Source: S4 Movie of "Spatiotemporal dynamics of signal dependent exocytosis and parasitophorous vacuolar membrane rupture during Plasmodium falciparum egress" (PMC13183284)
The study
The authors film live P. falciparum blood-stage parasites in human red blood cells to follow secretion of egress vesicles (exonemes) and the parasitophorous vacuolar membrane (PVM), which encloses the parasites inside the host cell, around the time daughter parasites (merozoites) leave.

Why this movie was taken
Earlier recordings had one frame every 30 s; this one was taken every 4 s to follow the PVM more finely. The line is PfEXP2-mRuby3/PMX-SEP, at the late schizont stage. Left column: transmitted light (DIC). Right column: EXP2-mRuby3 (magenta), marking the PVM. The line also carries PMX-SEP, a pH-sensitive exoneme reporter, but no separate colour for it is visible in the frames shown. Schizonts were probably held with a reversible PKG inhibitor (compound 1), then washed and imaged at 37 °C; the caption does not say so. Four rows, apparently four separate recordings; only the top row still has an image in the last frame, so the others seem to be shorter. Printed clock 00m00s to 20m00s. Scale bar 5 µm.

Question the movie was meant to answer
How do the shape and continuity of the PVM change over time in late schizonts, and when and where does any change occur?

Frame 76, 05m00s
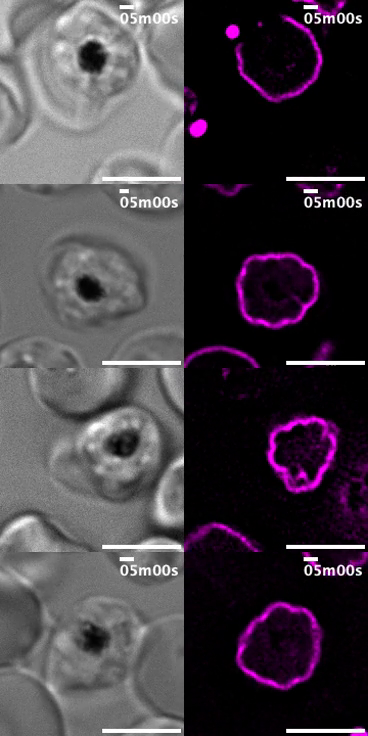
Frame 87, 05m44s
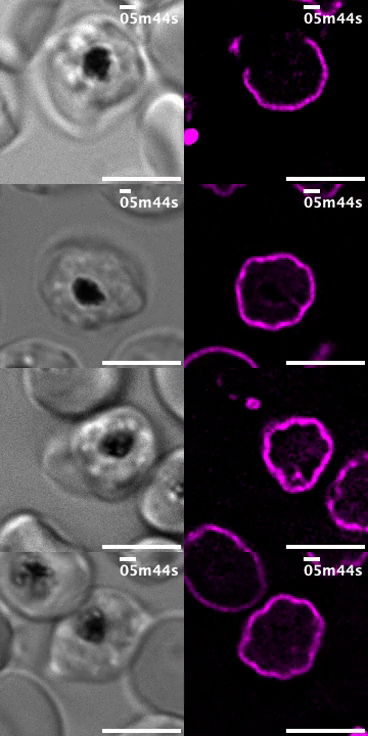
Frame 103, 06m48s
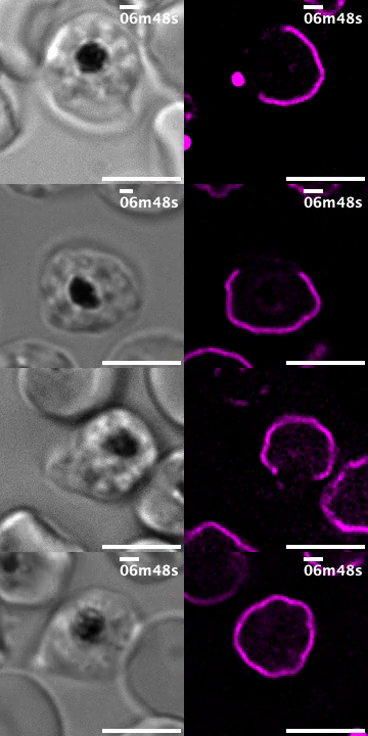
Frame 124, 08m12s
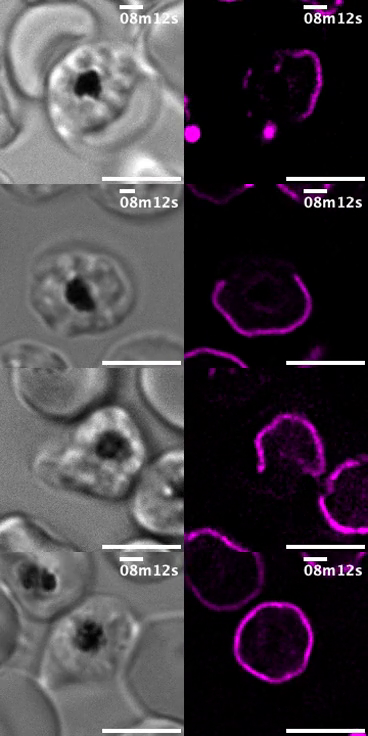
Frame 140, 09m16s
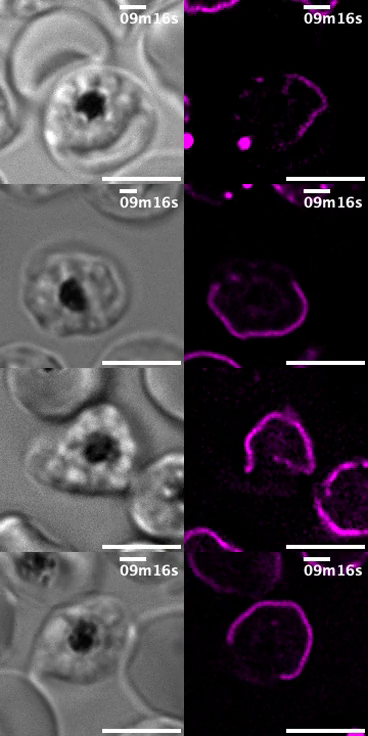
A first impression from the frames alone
The whole surviving PVM rim dims in the same step as the tear. Frames: EXP2 drops along the intact part of the membrane, not only at the hole. The notes estimate a fifth to a third. Bleaching or slow drift would not share the timing of rupture in four cells. Inference: a torn membrane that merely relaxed would be expected to keep or raise its EXP2 density, so the drop is puzzling. Options are sudden unfolding of sub-resolution wrinkles, escape of EXP2 or cleaved mRuby3 that sat in or faced the lumen, lateral spreading, or a changed fluorophore environment on mixing with host cytosol, including absorption by haemoglobin.

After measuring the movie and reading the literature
Vacuole membrane dims all around when it tears
In four of four malaria-infected cells in this movie, the untorn part of the parasite vacuole's outline lost about a fifth to a third of its fluorescent label signal within one or two frames of the tear; a fluorescence drop of this membrane marker at rupture has already been described, and these single-plane widefield movies cannot tell the cause.

Malaria parasites mature inside a vacuole whose membrane (PVM) must open before they can leave the red cell. The first reader noticed that when this membrane, labelled with EXP2-mRuby3, tears, the part that stays intact dims too. The cause cannot be settled here: full-depth volumes, a soluble vacuole marker and a blot for free tag are missing.

The observation holds in 4 of 4 cells. Signal integrated across the intact rim falls to 0.82, 0.79, 0.70 and 0.74 of its earlier level, mainly at frames 76, 94, 93-94 and 136, against frame-to-frame noise of 1-2%. Far from the tear the loss is nearly even. Neighbours do not step and the rim does not broaden, so bleaching, rescaling and simple blur are poor explanations. Saturated rims and clipped blacks make the exact sizes approximate.

It repeats in both other movies opened, but not equally: clear in 2 of 3 cells at 2 s, with only 4-9% loss in the third, and present by a cruder measure in 2 of 2 cells checked at 30 s. Inhibited cells were not examined.

Seen in the same step, the outline widens by 6-8% and inner haze falls by 35-51%. The 2 s cell that barely dims shows neither. In one 30 s cell the rim brightened on rounding and rupture undid it. I favour, at about 40%, relaxation of a taut round sac viewed in one widefield plane, with some spreading of label. This is inference, and several measurements go against it: simulated flattening at the measured widening leaves integrated signal at 0.96-1.02, and even a large polar hole only reaches 0.86; the two S4 cells that widen least dim most; row 3 starts dimming before it widens; S4 rims do not brighten on rounding.

The main rival is escape of a luminal mRuby3 pool blurred into the rim. Inner haze loss fits. Signal outside the rim rises in two S4 cells and two S5 cells, but falls in the other two S4 cells, and the non-dimming S5 cell shows a small rise too, so halo and moved membrane contribute.

The paper shows the dimmer arc in Fig 4A but plots only size and timing; the authors confirm widefield imaging. A 2025 study of the PP1 phosphatase (PMC11731718) already describes rupture as a rapid fluorescence decrease of EXP2-mNeonGreen and a luminal reporter. The drop is therefore known. What is left is its spread round the intact rim, its size in these cells, and its weakness in one.

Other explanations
1) Escape of a luminal or loosely bound mRuby3 pool blurred into the rim; about 30%. For: inner haze falls in 4 of 4 S4 cells and in S5 cell 2; signal outside the rim rises in rows 4 (2.3 to 4.1 at 6-9 px; 1.8 to 3.4 at 16-20 px) and, slightly, 3 (2.8 to 3.8 at 9-12 px), and in S5 cells 1 and 2; a luminal reporter is reported to dilute into host cytoplasm at rupture (PMC11731718). Against: outside signal falls in rows 1 and 2 (clipped blacks); S5 cell 3, which hardly dims, also shows a small rise outside (-7.0 to -5.5), so part is a shrinking dark halo; the rise is mainly on the tear side; S5 cell 3 loses little on opening. The EXP2 blot is cropped and cannot show free tag.
2) Unfolding of sub-resolution wrinkles; about 12%. For: outline grows. Against: happens from already smooth rings (rows 1, 4). Not testable at this resolution.
3) Focus jump; about 10%. For: the cell moves at rupture. Against: no broadening, neighbours in rows 2 and 3 steady, locked to rupture in 4 of 4.
4) Fluorophore environment or haemoglobin absorption; about 5%. Estimated small from established properties; not tested.
5) Bleaching: rejected for the step, though S5 shows slow decline.
6) Display rescaling: rejected, neighbours do not step.
Remaining few per cent: none of these.

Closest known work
PMC11731718 (opened by passage): P. falciparum with EXP2-mNeonGreen and luminal mRuby3; PVM rupture is "illustrated by a rapid decrease in the fluorescence intensities of both reporters, with mRuby3 being diluted in the host cytoplasm". Same: EXP2 signal drops at rupture. Differs: another tag and a spinning-disc microscope; the passages read do not separate intact rim from gap or give a size; its figure was not viewed. Left as new here: the drop is spread round the intact rim, 18-30% in 4 of 4 cells, and weak in 1 of 3 S5 cells.
Glushakova et al. 2018: cited by the source, not found by my searches, not opened; it may contain this.
PMC13183284 (source, opened): shown, not discussed.
PMC5824807 (P. berghei gametocyte egress): search abstract only, not opened.

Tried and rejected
Row 2 tracing with a wrong centre was discarded (corrected). Row 4 fixed cytosol boxes were contaminated by the moving rim. S5 cell 1 tracing lost the lower rim over the scale bar, so its radius and inner haze (which did not fall) are not used and its ratio is less secure. Bleaching, display rescaling and repeated frames were tested and rejected as causes of the step. Spread of signal into host cytosol as proof of luminal escape: tested, mixed. Simple hole or flattening optics as a full cause: tested, falls short.

